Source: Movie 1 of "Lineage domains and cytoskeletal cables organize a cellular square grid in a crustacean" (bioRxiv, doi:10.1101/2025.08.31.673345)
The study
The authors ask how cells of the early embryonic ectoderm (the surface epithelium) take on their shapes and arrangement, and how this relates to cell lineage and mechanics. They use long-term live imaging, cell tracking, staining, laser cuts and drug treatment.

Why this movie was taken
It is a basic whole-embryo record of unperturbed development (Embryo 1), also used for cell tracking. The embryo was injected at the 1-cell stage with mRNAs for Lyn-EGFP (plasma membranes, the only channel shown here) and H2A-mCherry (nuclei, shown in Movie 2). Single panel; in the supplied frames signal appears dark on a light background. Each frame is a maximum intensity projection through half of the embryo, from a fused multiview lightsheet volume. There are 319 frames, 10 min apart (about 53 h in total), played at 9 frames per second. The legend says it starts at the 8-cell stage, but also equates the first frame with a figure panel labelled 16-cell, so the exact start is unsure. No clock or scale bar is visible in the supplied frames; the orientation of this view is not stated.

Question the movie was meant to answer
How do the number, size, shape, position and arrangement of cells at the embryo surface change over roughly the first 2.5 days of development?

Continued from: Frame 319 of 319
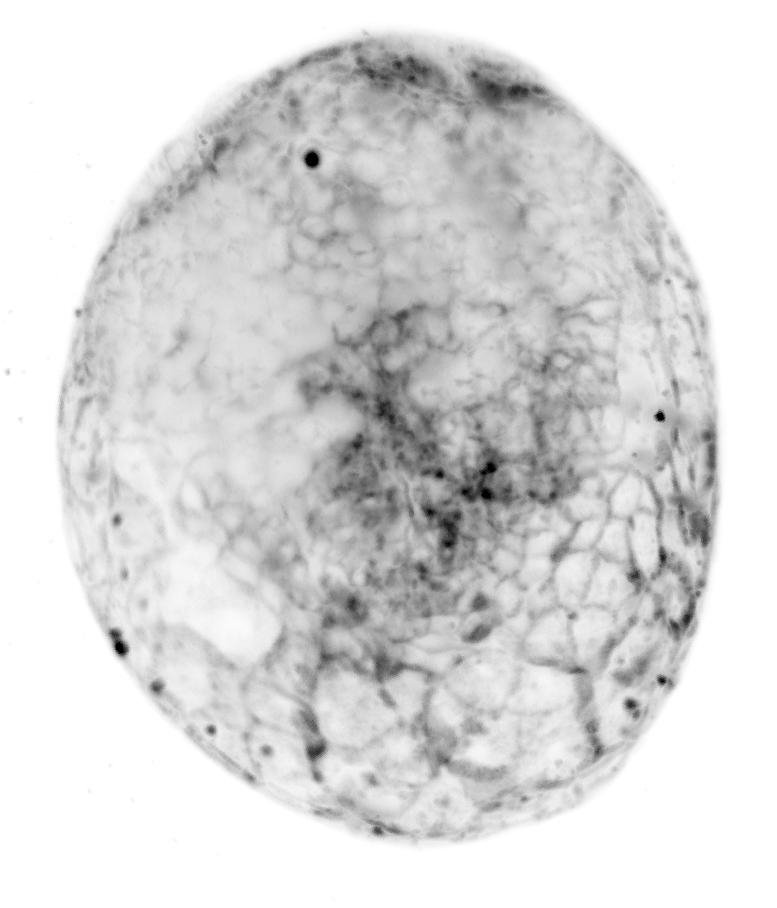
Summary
The embryo first divides a roughly fixed egg volume, then builds a surface epithelium by combining division with changes in cell contacts, and finally orders part of it. Fast, nearly synchronous cleavage takes about 7–8 visible blastomeres to 15 by 2.3 h and over 50 by 8.7 h, when the cycles fall out of step. Contacts broaden and become scalloped around 7–8 h. By 10–12 h, many cells reduce their exposed faces and gather into a polygonal sheet, probably through contraction or stronger adhesion, while others stay broad.

From about 14 to 33 h, patchy division rounds make the sheet's cells smaller, and the sheet extends toward its lower margin as broad cells there tighten their contacts or divide. Early rows form and dissolve. Around 37–44 h, lower cells flatten and the denser sheet spreads toward them. From about 42 h the centre looks increasingly tangled, but a surface-only map of the same embryo (Movie 4) shows an ordered grid of near-square cells there, with a midline lengthening by intercalation. The tangle is therefore probably deeper membrane projected through the ectoderm.

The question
The movie answers this partly. Cell number clearly rises and cell size falls (frames 1, 15, 53). Uneven, rounded blastomeres give way to a compact polygonal sheet beside broad, thin cells (61–83). The sheet then enlarges, its cells become smaller, and rows appear locally (149, 198), but division and probably rearrangement break many of these early ones up (166–179, 221). Lower cells flatten ahead of the sheet (221–240). The last arrangement, the grid, is mostly hidden in this view (267–319) and is read from Movie 4.

One projected half without nuclei or scale cannot give total counts, true areas or depth. Whole-embryo turning confuses position, and lineage and force are not shown. No cell is convincingly seen to move inside.

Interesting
1. Early alignment is short-lived, yet lasting order follows. A ladder-like row present at 25–28 h is lost as its cells round up and divide by about 29 h, whereas the later grid grows in Movie 4. Something may make later alignment survive division, such as oriented spindles or tension along rows. I am fairly sure of both patterns, less of the cause. Tracking neighbours and spindle angles, laser cuts along and across rows, and brief mitotic arrest at both ages would test this.

2. Cells outside the sheet contract and re-spread within 20–90 min around 17–19 h. This could be pulsed actomyosin that remodels the margin. I am moderately sure of the shape changes, although neighbours may replace one another. Myosin imaging with nuclear tracking, plus myosin inhibition, would test it.

3. Dense membrane spots at the margin can look like cells being pulled inside, but the best-followed one (13.3–15 h) is the cleft between two new sisters, which fades within about an hour. A striated block at the advancing edge behaves differently: it condenses to an oval by 40 h and a speck by about 43 h, so cell death and clearance seem likely, though sinking is possible. Nuclei tracked in the same view, a caspase or membrane-phosphatidylserine reporter, and unprojected volumes would distinguish these.

